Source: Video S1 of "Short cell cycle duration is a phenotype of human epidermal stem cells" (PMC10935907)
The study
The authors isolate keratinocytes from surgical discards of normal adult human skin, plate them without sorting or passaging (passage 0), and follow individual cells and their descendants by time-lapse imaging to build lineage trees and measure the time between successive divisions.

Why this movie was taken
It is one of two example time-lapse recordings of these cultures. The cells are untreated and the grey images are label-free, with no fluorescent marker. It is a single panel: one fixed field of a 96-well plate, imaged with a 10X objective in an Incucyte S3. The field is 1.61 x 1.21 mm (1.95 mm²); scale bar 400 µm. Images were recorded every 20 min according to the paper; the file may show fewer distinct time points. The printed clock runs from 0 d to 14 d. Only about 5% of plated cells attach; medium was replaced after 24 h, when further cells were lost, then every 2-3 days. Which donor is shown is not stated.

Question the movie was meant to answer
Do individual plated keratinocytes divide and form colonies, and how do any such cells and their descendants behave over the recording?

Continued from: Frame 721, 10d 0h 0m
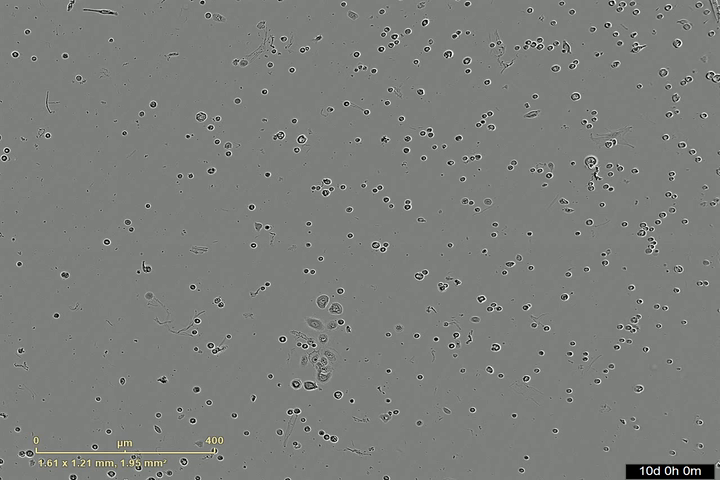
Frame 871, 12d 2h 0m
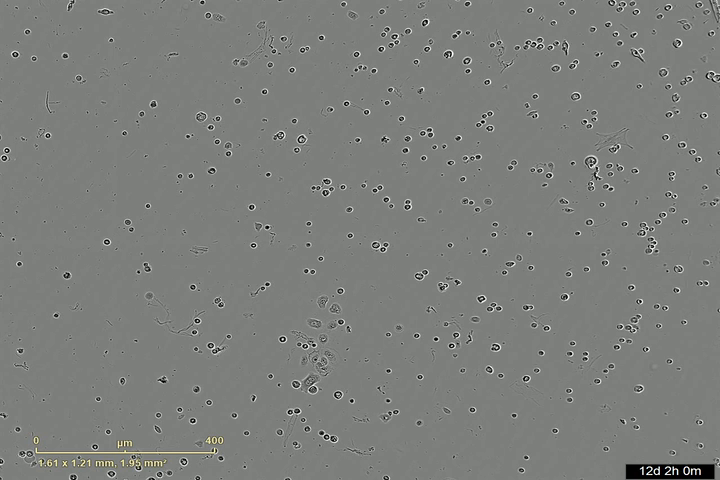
The clone stays at about 14 cells through these 50 h, but one member still tries to divide. In the lower set a granular cell rounds up at 10d 6h, pinches into two lobes at 10d 6h 40m, and is a single cell again by 10d 7h 20m, apparently with two nuclei. Its cleavage furrow probably regressed, so it entered mitosis without gaining a daughter. The cycle therefore had not stopped in every cell; failed division is known in differentiating human keratinocytes (PMC3004957), though stress could also cause it. This cell then crawls to the two refractile cells at the lower end and spreads beside them.

Those two stay round throughout, which favours weakened adhesion, differentiation or death over mitosis. The upper cells have narrower, more crumpled outlines and coarser contents, suggesting retraction and stress or terminal commitment.

Above the strand's former site, the probable fibroblast is clearly alive. It narrows by 10d 8h, then broadens to a four-pointed shape about 80 µm across, probably stretched by actin bundles anchored at its corners. At the field margin, a long spindle shortens by about half, so its adhesion is being withdrawn. Most round cells are unchanged.

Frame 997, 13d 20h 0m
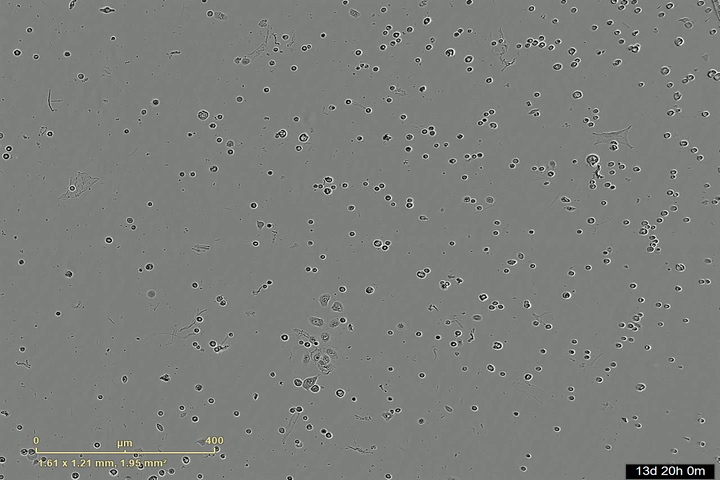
The keratinocyte clone stays stalled at about 14 cells, with no identifiable division over these 42 h. At its lower end, the granular, probably binucleate cell is drawn into a compact, pointed form by 12d 9h 20m and remains so between its two round neighbours. Weakening integrin adhesion with continued actomyosin contraction could do this, through stress or differentiation. The upper cells barely move, which suits growth arrest, though its cause is unproven.

Far from the colony, a thin, ragged sheet about 85 µm across, with a round body on it, appears all at once at 12d 4h, just as the whole field shifts slightly, and then keeps its outline for about 40 h. It was probably carried in when the plate was handled for a medium change. A cornified squame or dead-cell remnant fits better than a living cell, which would keep remodelling its edges. The colony itself rides this out, so its attached members remain anchored.

Above the strand's former site, the probable fibroblast remains stretched, with inward-curving sides that suggest tension between its anchored corners. Most round cells are unchanged, so dividing descendants have come from only one founder here.

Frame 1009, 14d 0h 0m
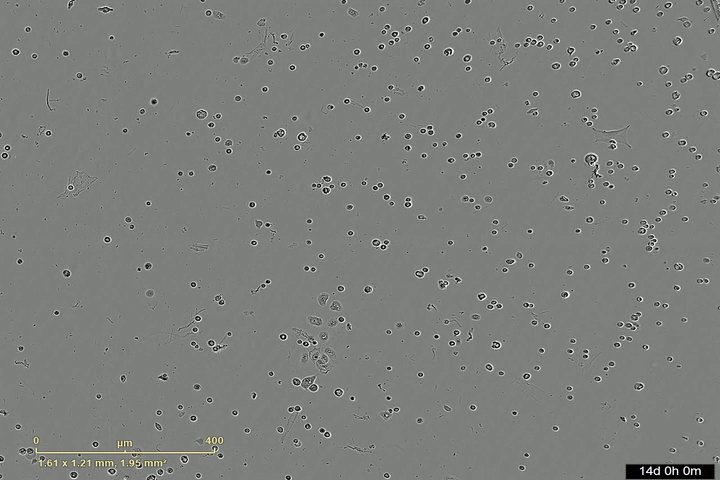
The keratinocyte clone shows no net growth or identifiable division over these last four hours. It ends at about 14 cells, still with round members at its lower end, and its upper cells keep their outlines and spacing. The slight displacement is shared by the whole field, so it is not migration.

No new cell has been added for over five days, since 8d 18h 40m, and the one later attempt at division failed. Empty substrate surrounds the colony, so simple crowding is unlikely to explain it. Terminal commitment, stress or an unfavourable local environment are plausible, and label-free images cannot separate them. All the members descend from one founder through thirteen divisions between 4d and 8d 18h 40m, most lines passing through four rounds.

The probable fibroblast keeps its four-cornered, stretched shape, suggesting its anchors still hold, though four still hours add no new evidence that it is alive. Nearly all the round cells remain unspread, so attachment followed by repeated division was rare here.

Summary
Epidermal keratinocytes renew the skin when basal cells, held by integrins, divide and some daughters commit to differentiate. Isolation breaks these contacts, so a founder must re-adhere, spread and resume cycling. Here round cells settled within about 80 min, and nearly all then stayed unspread; for three days loose small cells drifted in one shared direction. A few spindle cells of uncertain identity gripped the plastic from about 11 h. In one touching pair, one cell spread, probably through integrin adhesion and lamellipodia, while its partner shrank away. The spread cell divided at 4d 0h and its daughters at 5d 12h 40m and 5d 15h 20m. The clone reached eleven cells by 8d 4h and about 14 by 8d 18h 40m, then gained none to 14d as some members rounded or retracted. At a probable medium change between 6d 3h 20m and 6d 4h, the fibrous strand, tight cluster and many loose cells vanished, while the clone held on. Two cells began cleavage but became one again: a second spread cell at about 4d 21h and a clone member at 10d 7h.

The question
Yes, but very rarely in this field. One spread cell founded one colony, and its descendants can be followed through thirteen completed divisions to about 14 cells. The founder took four days to divide; her daughters took about 37 and 39 h; later cycles ranged from about 19 to 47 h, and sisters were often similar. Most lines stopped after four rounds and one pair of sisters after three. The overlapping lower cells make the final count uncertain by about one, and the quartet changed places, so some grandparent assignments remain open. Nearly all other cells never divided. Keratinocyte identity rests on shape alone. In the study's other recording, colonies reach hundreds of cells by day 10, so this small clone is not typical of every culture; whether donors differ is not stated.

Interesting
First, the clone stalled for over five days with empty substrate around it. Limited proliferative potential, differentiation or stress could explain this, while simple crowding is unlikely. I am confident of the stall but not its cause. EdU, involucrin or keratin 10, and p16 staining, plus replating in fresh medium, would help separate these.

Second, two cells pinched into two lobes and then re-fused, apparently leaving two nuclei. Failed cytokinesis is the best reading; in human epidermis, cycling keratinocytes that begin to differentiate can become binucleate and polyploid (PMC3004957), but stress could do the same. Confidence in the re-fusion is high, in its cause low. A nuclear and membrane label, with differentiation markers at the end, would test it.

Third, some cells spread very late: one that had been round for days became a spindle from 6d 1h 20m, and another at the field margin sprouted branches from about 6d 20h. Long-lasting roundness therefore mixes dead or committed cells with live ones slow to engage integrins. Retention and late spreading are clear, but the live fraction is unknown. Live/dead dyes, β1-integrin staining and replating on collagen or laminin-332 could measure it.

